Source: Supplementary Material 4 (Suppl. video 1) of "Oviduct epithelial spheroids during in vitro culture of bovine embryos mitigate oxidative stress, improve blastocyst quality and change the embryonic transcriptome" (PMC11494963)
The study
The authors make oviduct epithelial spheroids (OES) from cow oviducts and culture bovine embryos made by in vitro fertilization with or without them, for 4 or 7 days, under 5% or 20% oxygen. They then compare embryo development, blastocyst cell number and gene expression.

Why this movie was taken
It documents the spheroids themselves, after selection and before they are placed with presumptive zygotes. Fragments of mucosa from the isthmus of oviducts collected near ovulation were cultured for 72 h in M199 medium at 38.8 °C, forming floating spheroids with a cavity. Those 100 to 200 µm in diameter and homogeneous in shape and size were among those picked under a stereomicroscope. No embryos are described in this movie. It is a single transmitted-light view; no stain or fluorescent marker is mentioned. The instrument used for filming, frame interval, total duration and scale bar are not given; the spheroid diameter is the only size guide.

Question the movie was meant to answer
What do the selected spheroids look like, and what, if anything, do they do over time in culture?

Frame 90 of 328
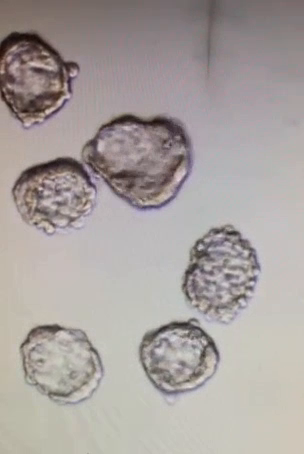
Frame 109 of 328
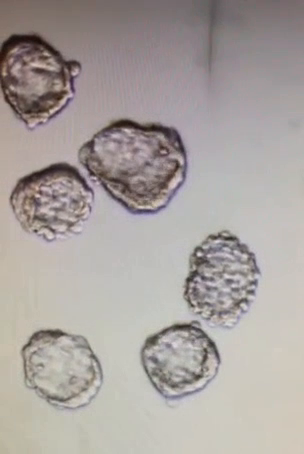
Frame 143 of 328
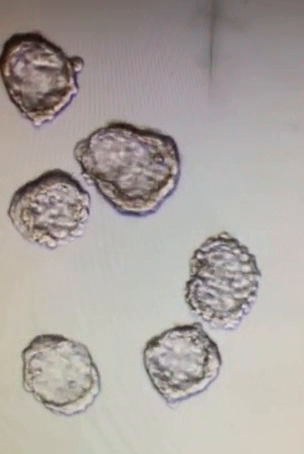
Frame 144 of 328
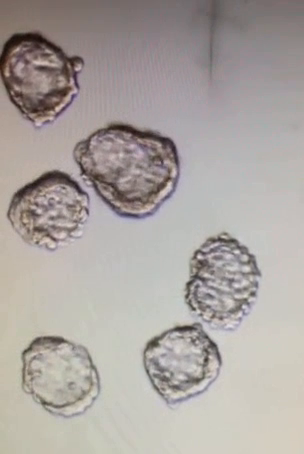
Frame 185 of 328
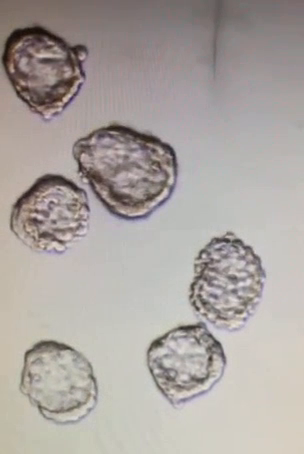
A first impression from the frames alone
The partner starts turning opposite to the roller as contact is lost, and nearly stops as the gap widens. Seen: while the two touch, the partner keeps its cell pattern and orientation. As a clear strip opens (about frames 90-109), its surface cells and outline begin turning counter-clockwise while the roller swings clockwise. Most of the turning falls between frames 143 and 253, and it almost ceases by 291 as the gap opens. Inference: contact may lock the partner, and a thin fluid layer may then let the roller's ciliary flow turn it like a gear. The alternative is that the partner's own cilia become able to turn it once it is free and later lose net torque. Either way, one spheroid's motion depends on the distance to its neighbour, which matters for how spheroids would stir medium around nearby embryos.

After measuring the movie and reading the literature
A spheroid turns briefly after leaving its neighbour
In one movie, one ball of cow oviduct cells barely turned while touching a larger ball, turned the other way by about 36 to 42 degrees as a thin gap opened, and nearly stopped before the gap widened; turning by its own cilia is the likeliest but untested cause.

Tests that would settle the cause, stopping the cilia, isolating the partner or tracing flow in the gap, cannot be made from this movie. What follows is timing in one pair.

Oviduct spheroids carry beating cilia on their outside, so a free one can turn itself. The question is whether a smaller spheroid beside a large rolling one is turned by its neighbour.

The turning is real. The partner drifts slightly clockwise in contact (+2.0 degrees per 30 frames), reverses as a seam appears (frames 63-93), turns counter-clockwise at 7.7 during frames 123-243, then slows to 1.6 and 0.3. A second method agrees, with a net turn of 36 or 42 degrees. Synthetic turns are recovered and camera roll is excluded.

Turning begins close to loss of contact. The near-stop is different. At each of five thresholds the mean gap at 243-273, when the partner has almost stopped, is close to that at 183-243, when it turns fast; the large widening follows. Against this, speed does fall with gap after frame 93 (rho -0.43 to -0.49), and a second gap estimate widens earlier. A loose link to distance therefore remains possible.

A simple gear fits poorly. From frame 183 to 243 the facing edges move in opposite directions, and when the roller spins fastest the partner nearly stops. But from 123 to 183 they move the same way, as a gear would, and ciliary flow can outrun the surface that makes it. I leave the gear at about 15%.

Self-driven turning is ordinary here: six of six tracked spheroids turn at some time, and two of two well-separated ones turn throughout, in opposite senses. Contact may restrain it, but the second pair is mixed. Its members slow while still about 4 pixels apart, and one later turns fast beside a thin seam that had opened 40-70 frames earlier, then slows as the seam narrows. I had first described that late turn as having no visible gap; the added measurement corrects this. A small cell tag in the first pair's gap may also have coupled the two.

The paper attributes the movements to outward cilia and, in the passages found, describes no pair behaviour. Spinning and non-spinning spheroids are described in nasal tissue, and repulsion between ciliated spheroids in airway constructs. What is left as new is one release from contact followed by a limited counter-turn. It is a modest new case of known self-rotation, with its cause untested.

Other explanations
(a) Fluid gear, roller flow turning the partner (about 15%). FOR: opposite senses; onset as the seam opens; speed is high only in a narrow gap and falls with gap after frame 93; at 123-183 the facing edges, with centre motion, travel the same way (-1.9 and -2.5 px/30 frames). AGAINST: spin alone moves the partner's edge faster than the roller's (5.5 versus 3.6, then 4.9 versus 2.1); at 183-243 the total edge motions oppose (-2.4 versus +3.1); at 243-273 the roller is fastest (8.2) while the partner nearly stops at the same mean gap. Ciliary flow can exceed edge speed, so a changing ciliary patch facing the partner is not excluded. 
(b) Mechanical coupling through a small bright cell tag on the roller (about 13%). FOR: it lies at the contact in 63-141 and leaves by about 201-231, overlapping most of the turning and leaving near the slowing. AGAINST: no continuous bridge is resolved; rotation stays fast at 201-219. It may add to the main explanation. 
(c) Medium swirl or dish drift (about 6%). AGAINST: neighbours turn in opposite senses with different time courses. No flow tracer exists to test it. 
(d) Camera roll, splice or compression (under 1%): fixed line, two methods agree.

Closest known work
Nearest: PMC5364668 (passages read). Healthy human nasal explant spheroids either spin about their own axis by ciliary movement or beat without rotating. Same: tissue-fragment spheroids with outward cilia, spinning or not. Left as new: the timing of one spheroid's turn around loss of contact. 
PMC12467051 (passages read): beating cilia made two mature airway spheroids repel and prevented stable contact. Same: paired ciliated spheroids separate; differs: no spin change on release in the passages read. 
PMC10811512 (passages read): ciliated human biobots switch movement types, with collisions suggested as a cause; trajectories, not paired spin. 
PMC10293210 (passages read): same bovine spheroids, outward beating, 25% ciliated cells; video not seen. 
PMC5070036 (passages read): model of self-spinning Volvox; it cites Drescher 2009 'Dancing Volvox: hydrodynamic bound states' (PMC4833199, could not be opened), which remains a lead. 
PMC10336088 (abstract opening only): coupling of synthetic micro-rotors.

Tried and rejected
Rejected: a proportional rise of partner speed with roller speed; gap width as the cause of the near-stop, since the mean gap is unchanged at five thresholds, although the negative correlation after frame 93 leaves a looser link open; camera roll; frame splice. Withdrawn after the added test: my statement that the second pair showed no gap during its late fast turn. A thin seam is visible, so it is a weaker counterexample. The first gap mask could not resolve the gap and was replaced. The top-left body's first interval matched poorly (NCC 0.42). Frame interval unknown: held frames and screen lines suggest filming of a monitor (inference). Searches for paired rotation of ciliated spheroids found no match.

